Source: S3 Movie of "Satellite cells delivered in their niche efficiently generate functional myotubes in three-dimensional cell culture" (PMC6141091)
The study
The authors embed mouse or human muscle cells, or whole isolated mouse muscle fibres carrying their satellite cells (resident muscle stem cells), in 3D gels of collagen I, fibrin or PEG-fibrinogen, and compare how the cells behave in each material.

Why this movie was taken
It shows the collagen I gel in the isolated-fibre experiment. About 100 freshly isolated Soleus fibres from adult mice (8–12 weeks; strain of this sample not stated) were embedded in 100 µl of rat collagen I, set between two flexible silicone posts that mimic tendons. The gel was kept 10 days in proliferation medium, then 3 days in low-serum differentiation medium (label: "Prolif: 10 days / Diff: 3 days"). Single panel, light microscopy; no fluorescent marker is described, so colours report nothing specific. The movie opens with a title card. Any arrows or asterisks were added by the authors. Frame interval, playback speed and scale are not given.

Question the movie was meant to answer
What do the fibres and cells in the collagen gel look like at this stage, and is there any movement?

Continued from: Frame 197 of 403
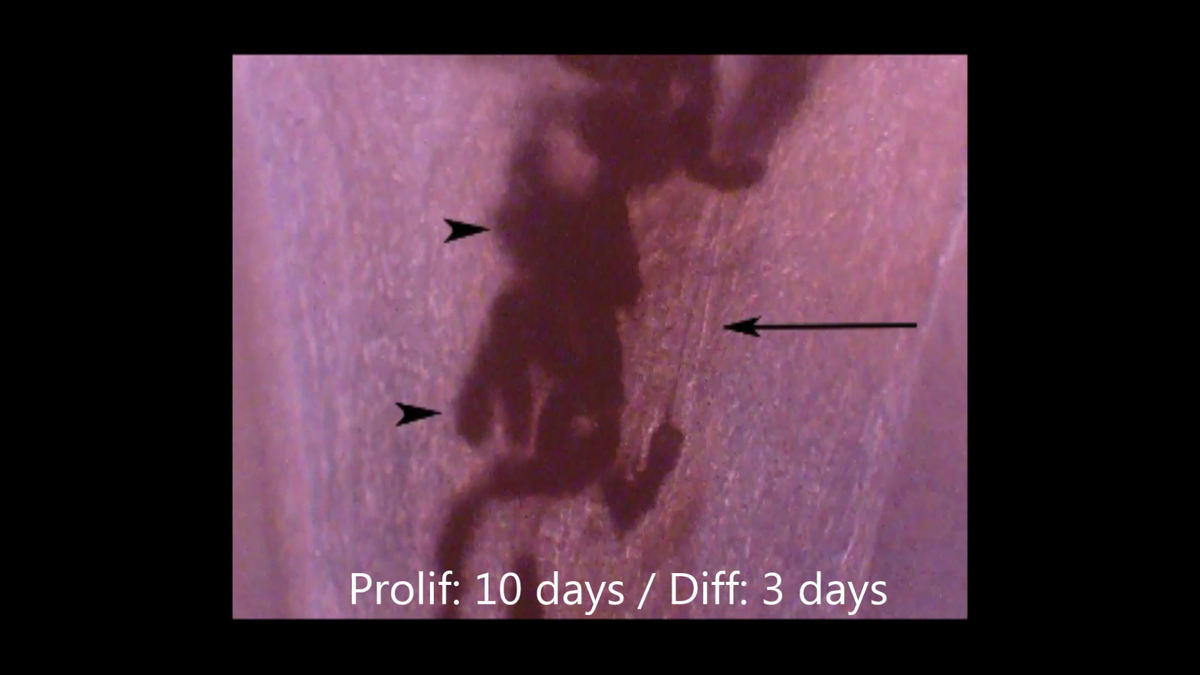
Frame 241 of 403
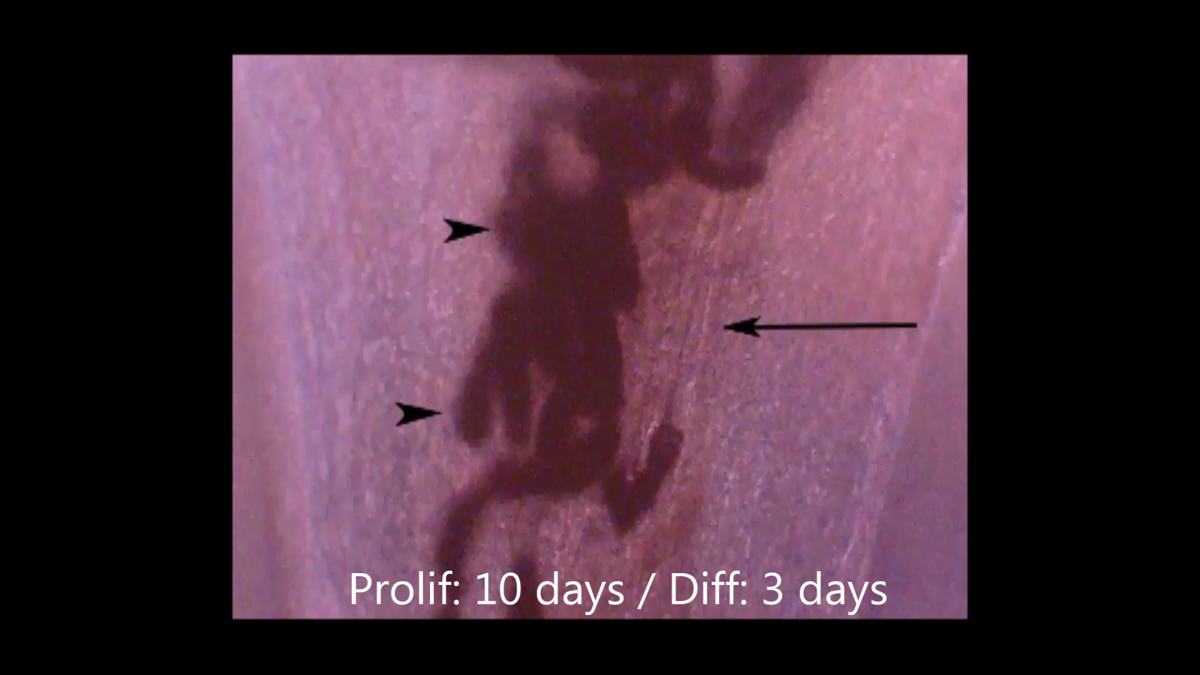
The arrowed lines twitch near frames 201 and 211, then rest for the remainder of this stretch. Each twitch rises faster than it falls. That is the usual asymmetry of striated muscle, in which calcium release is abrupt while its removal and the recoil of the surroundings take longer.

The collagen shows how far the force reaches. During a twitch the matrix between the two rod ends converges on the middle of the lines, while the gel to their side does not show the same convergence. A thin cell or small bundle therefore works mostly on its own anchors, and too weakly to deform the whole gel as a coordinated muscle would. Near frames 222 and 239 much of the field shifts slightly without the lines shortening; as before, a jolt or an unseen contraction elsewhere would both fit.

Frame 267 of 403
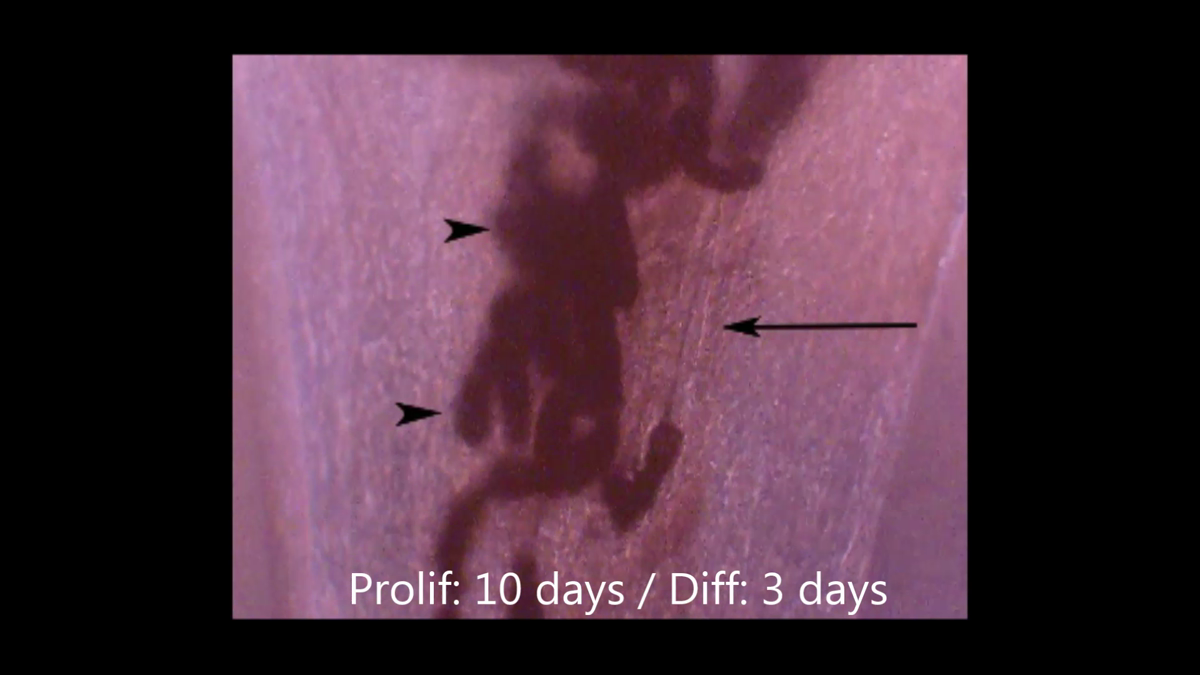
The arrowed lines start twitching again after their pause, once near frame 253 and again at frame 266, as this stretch ends. The closing of the gap matches the earlier twitches in size, so the pause did not reflect lasting fatigue or damage; the cells probably just did not fire.

In the collagen gel, then, three days in low serum have sufficed for at least a little working muscle: excitation, calcium release and sarcomere shortening are most likely all in place in the arrowed tract. It remains small in scale. The lines' varying crispness between twitches is noise and does not indicate growth. The opaque fibres still do no visible pulling of their own, which is compatible with death or hypercontracture.

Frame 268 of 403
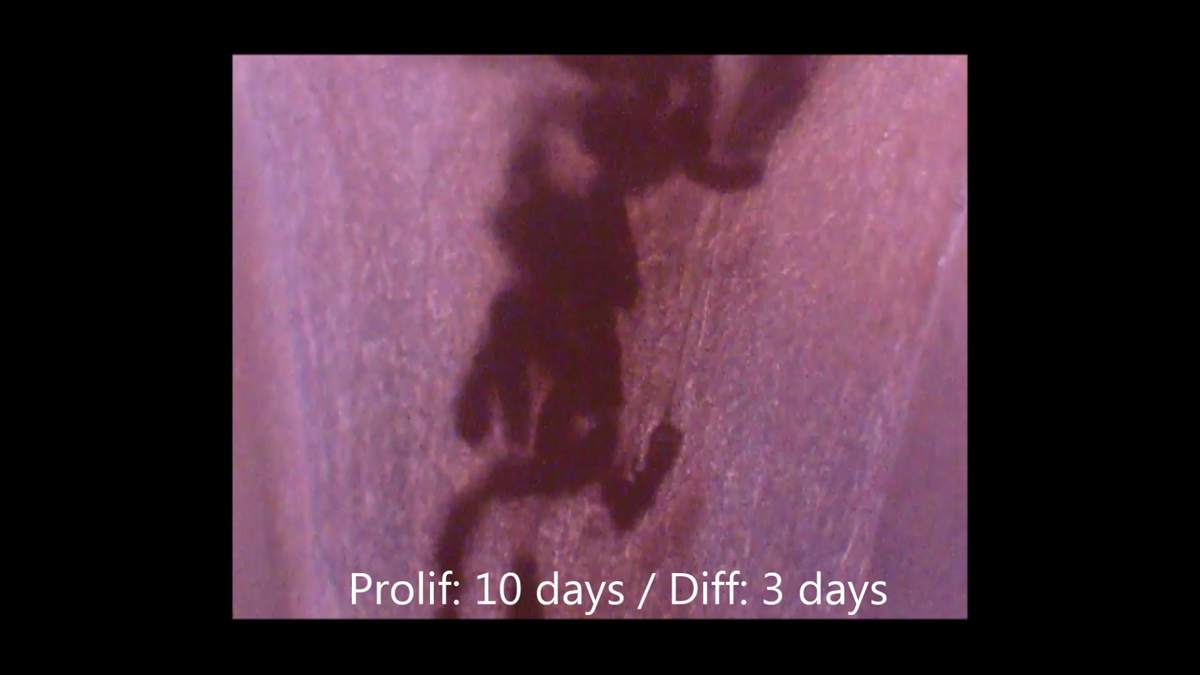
The cells in the thin lines are relaxing from the twitch that has just peaked: over this single-frame step the gap they span reopens slightly. The authors' marks have also gone, and the blunt rods keep their shapes.

With the arrow removed, one thin line can be followed more easily from the rod tip toward the upper clump. A myotube joined to a parent fibre's end would use that rigid rod as an anchor, as tendon would serve it in the animal, so its shortening tows the rod tip. Progeny that migrated off a fibre while keeping contact could end up this way, but the contact alone does not show which fibre the cell came from.

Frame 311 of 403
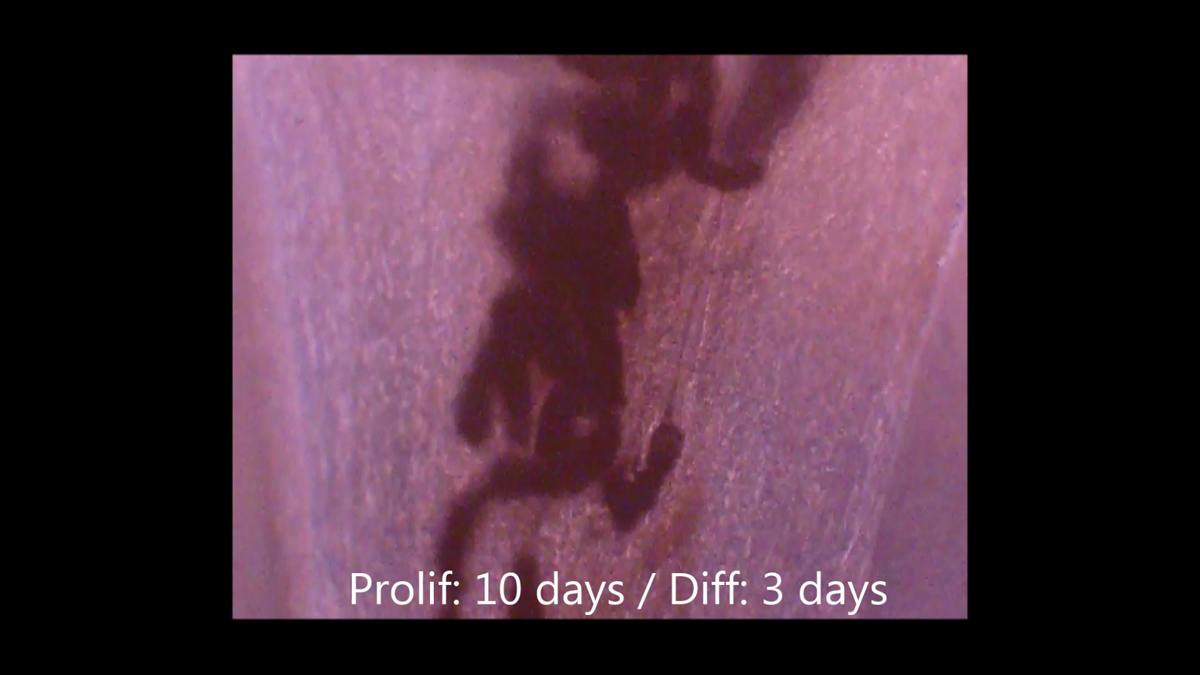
The thin lines twitch four more times in this stretch, near frames 272, 289, 296 and 305, again pulling the rod tip and the upper rod end toward each other and releasing them. The blunt rods keep their bends while being towed.

The firing is more frequent than during the pauses while the marks were displayed, though still uneven. New myotubes usually begin with embryonic and neonatal myosins, and without a nerve their contractile type need not match the slow Soleus parent, so the speed of these twitches cannot by itself show whether a young myotube or a surviving thin fibre is contracting. Cells in the same tract could also be generating steady, non-muscle actomyosin tension, which would keep the collagen taut between twitches and set the load against which the muscle cell shortens.

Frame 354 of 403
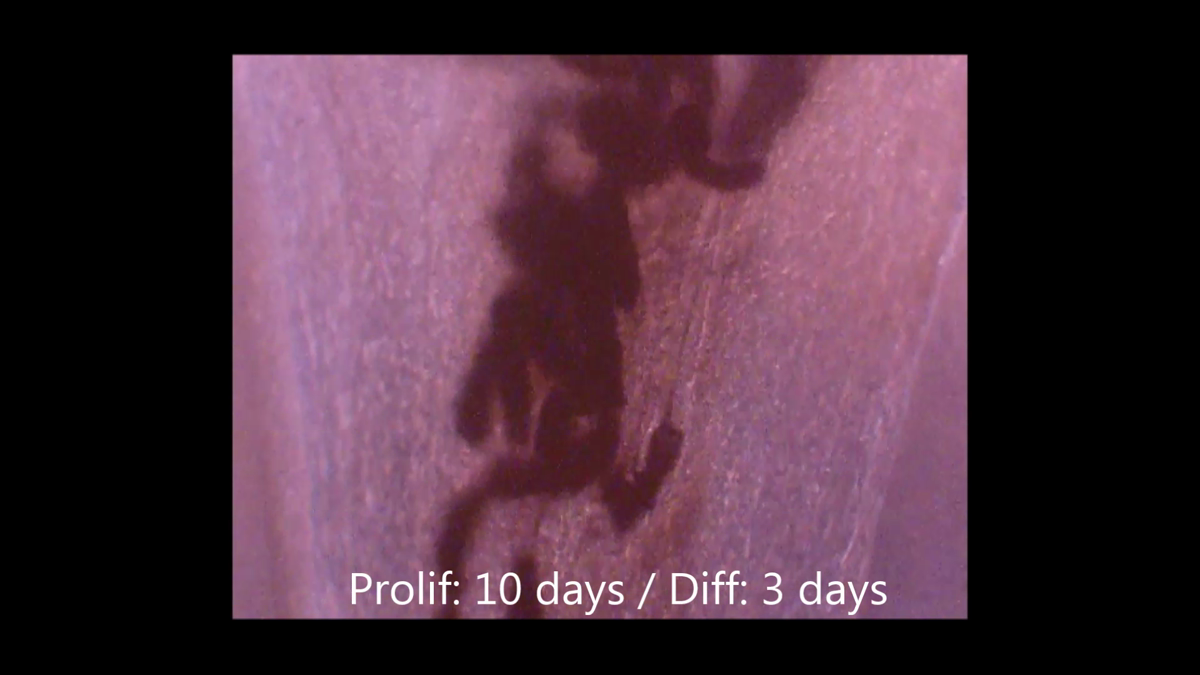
The thin lines twitch near frames 322, 339 and 347, with much the same small pull on the rod tip and the upper rod end each time. Around frames 330 and 336 much of the gel also shifts a little without the lines shortening; at 336 that runs straight into the next twitch, so a contraction elsewhere in the gel is possible, as is a jolt.

The repeating pattern shows that the cells are excitable, but not how they are triggered or how many of them there are. Calcium imaging would show whether one cell or several fire together, and a sodium-channel blocker would test whether action potentials drive the twitches. Staining nuclei together with myosin heavy chain would show whether the lines contain multinucleated myotubes. The viability of the clumped parent fibres stays open, because being towed passively does not exclude living but silent fibres.

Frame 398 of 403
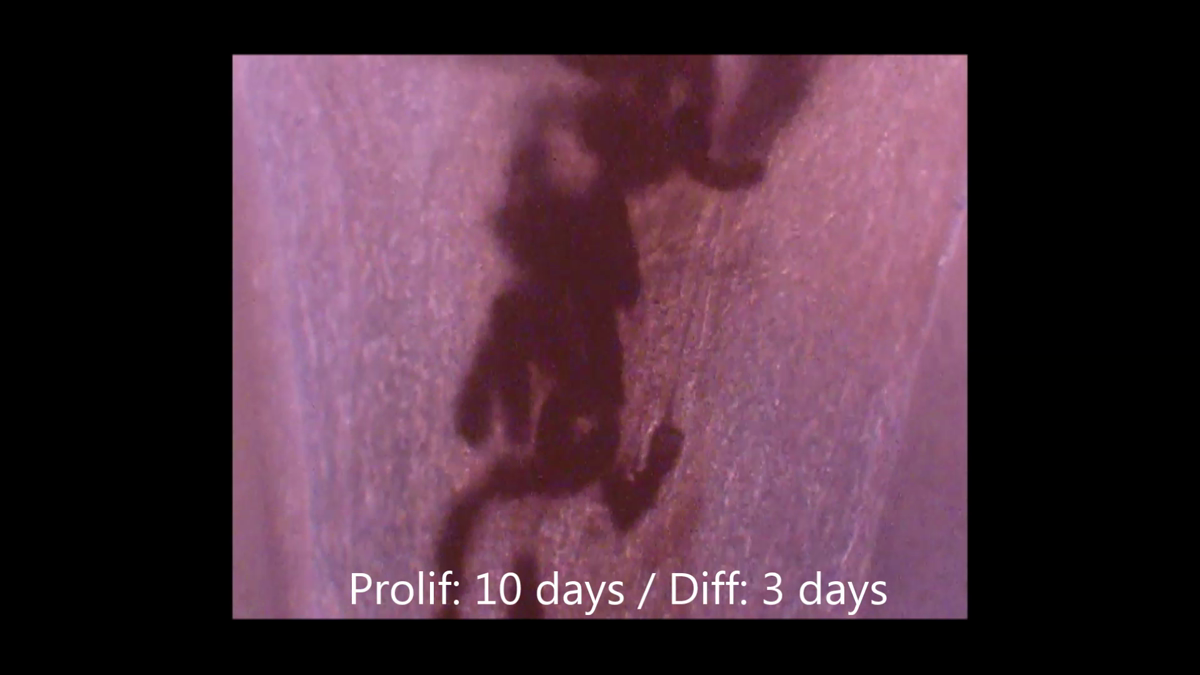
The thin lines twitch most often in this stretch, near frames 359, 364, 370, 383 and 389, and the pull at frame 364 is the largest of the movie, about half as strong again as a typical one. It begins before the previous twitch has fully relaxed. Overlapping calcium release could make the second shortening add to the first, or extra cells may have joined in; the frames cannot separate these.

So the answer for this field is a compacted-looking collagen gel holding bent, clumped, passive fibres that are probably hypercontracted or dead, beside a small tract that twitches repeatedly but weakly. Collagen I has not blocked muscle maturation outright. In other work, collagen mixed with Matrigel supports sarcomeres and stimulated twitches [PMC10873406]. Few working cells could reflect sparse satellite-cell progeny or competition from fibroblast-like cells, but that is a guess. One brief field cannot show how this matrix compares with fibrin or PEG-fibrinogen.

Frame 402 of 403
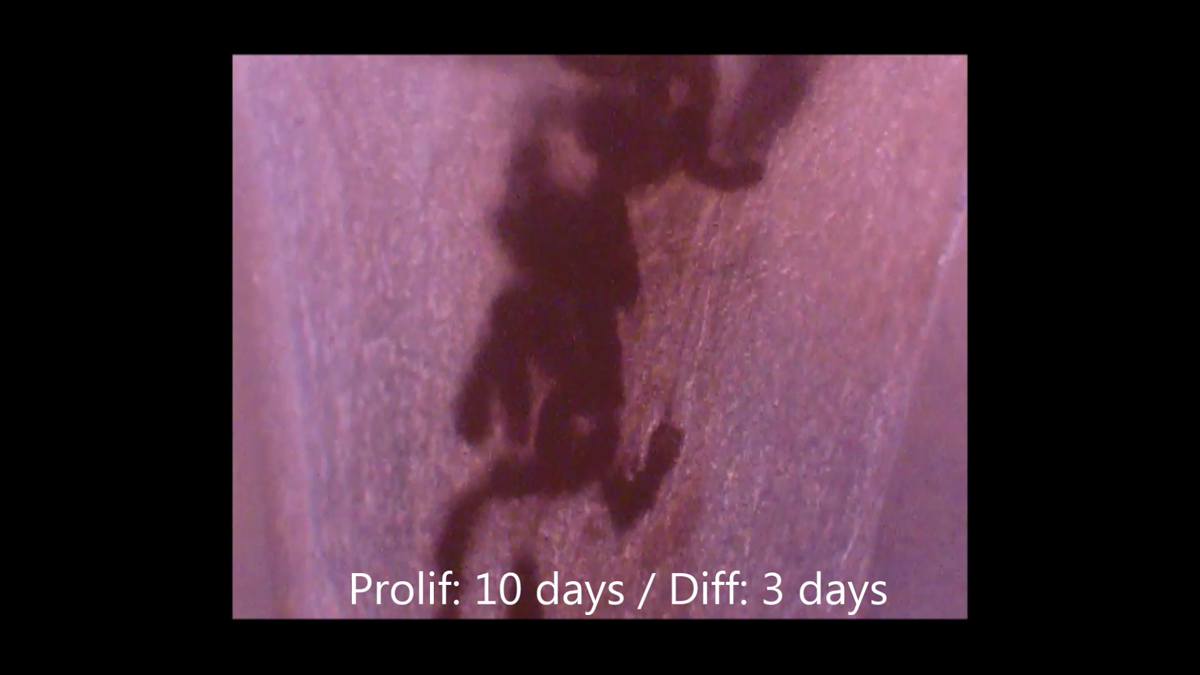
The thin lines twitch once more, peaking near frame 400, and have largely relaxed by frame 402. The rod tip and the upper rod end are again drawn together by about 1% of the gap, so the movie closes with the tract still active.

Relative thickness gives one remaining clue to what is contracting. The lines are several times thinner than the blunt rods, so if the rods are single parent fibres, the lines are unlikely to be intact fibres of the same kind. Thinness together with fast, repeated shortening suits young myotubes with few nuclei better than spindle-shaped unfused cells or taut collagen. With no scale, and with the rods possibly being bundles, a thin surviving fibre cannot be excluded, and fusion itself is not seen.

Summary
Satellite cells on isolated Soleus fibres can activate, leave the fibre, divide and, once serum is withdrawn, fuse into myotubes. Those steps are known from other work; none happens on screen here, because the movie shows one stage after 10 days of proliferation and 3 of differentiation.

The title card fills the opening (frame 64), and the culture is in view by frame 91. The embedded fibres form an opaque, tangled clump with blunt, bent rods, probably hypercontracted or dead fibres. Beside it, thin straight lines run from a rod tip toward the upper clump, roughly along the gel's length. The authors mark the clump and the lines separately by frame 154, and the marks are gone by frame 268. The lines twitch: from about frame 123 to frame 402 the two rod ends they join are briefly drawn together and released 23 times, by about 1% of the gap, while the rods themselves are towed without visibly shortening. The lines therefore most likely contain at least one thin, working myotube. Cells gripping collagen through integrins probably aligned and compacted the gel earlier, but the starting shape is not shown.

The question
The movie largely answers this. Frames 91, 154, 268 and 402 show clumped, bent, opaque fibres with a few thin, aligned lines beside them, and no obvious myotube network. There is movement, but it is small and easily missed: repeated twitches centred on the lines, for example near frames 125, 201, 289 and 400, with the largest at 364. They come irregularly, with pauses (about frames 171–199 and 213–249) and a busier spell after 350. Each rises in two or three frames and is mostly over within six; at ordinary video speed that is about a fifth of a second, and about two twitches a second overall. This is weak, local contraction, not coordinated shortening of the whole gel. The frames cannot show whether the opaque fibres are alive, how many cells contract, whether they arose by fusion of satellite-cell progeny, or how collagen compares with the other gels.

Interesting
1. The twitching lines end on stiff, apparently passive rods. A myotube may use the remains of parent fibres as anchors. I am confident of the twitching and its location, moderately so that it is a new myotube and not a thin surviving fibre. Calcium imaging with nuclear, desmin and myosin heavy chain staining would separate these; a sodium-channel blocker would test whether action potentials trigger it.

2. The fibres lie bunched together, many bent. Cell-driven compaction may have gathered and buckled them, or they may have clumped or hypercontracted at embedding. Similar opaque, blunt rods appear in the same paper's PEG-fibrinogen movie, beside contractile myotubes, so this form is not special to collagen and does not rule out new muscle nearby. Confidence in the cause is low. Imaging from day 0, with a viability dye and a myosin inhibitor such as blebbistatin in some gels, would tell.

3. Several times, for example near frames 104, 239 and 336, much of the gel shifts slightly without the lines shortening. A jolt to the dish or a contraction out of view could do this. Confidence is low; filming a wider field that includes the posts and a fixed mark on the dish would separate them.

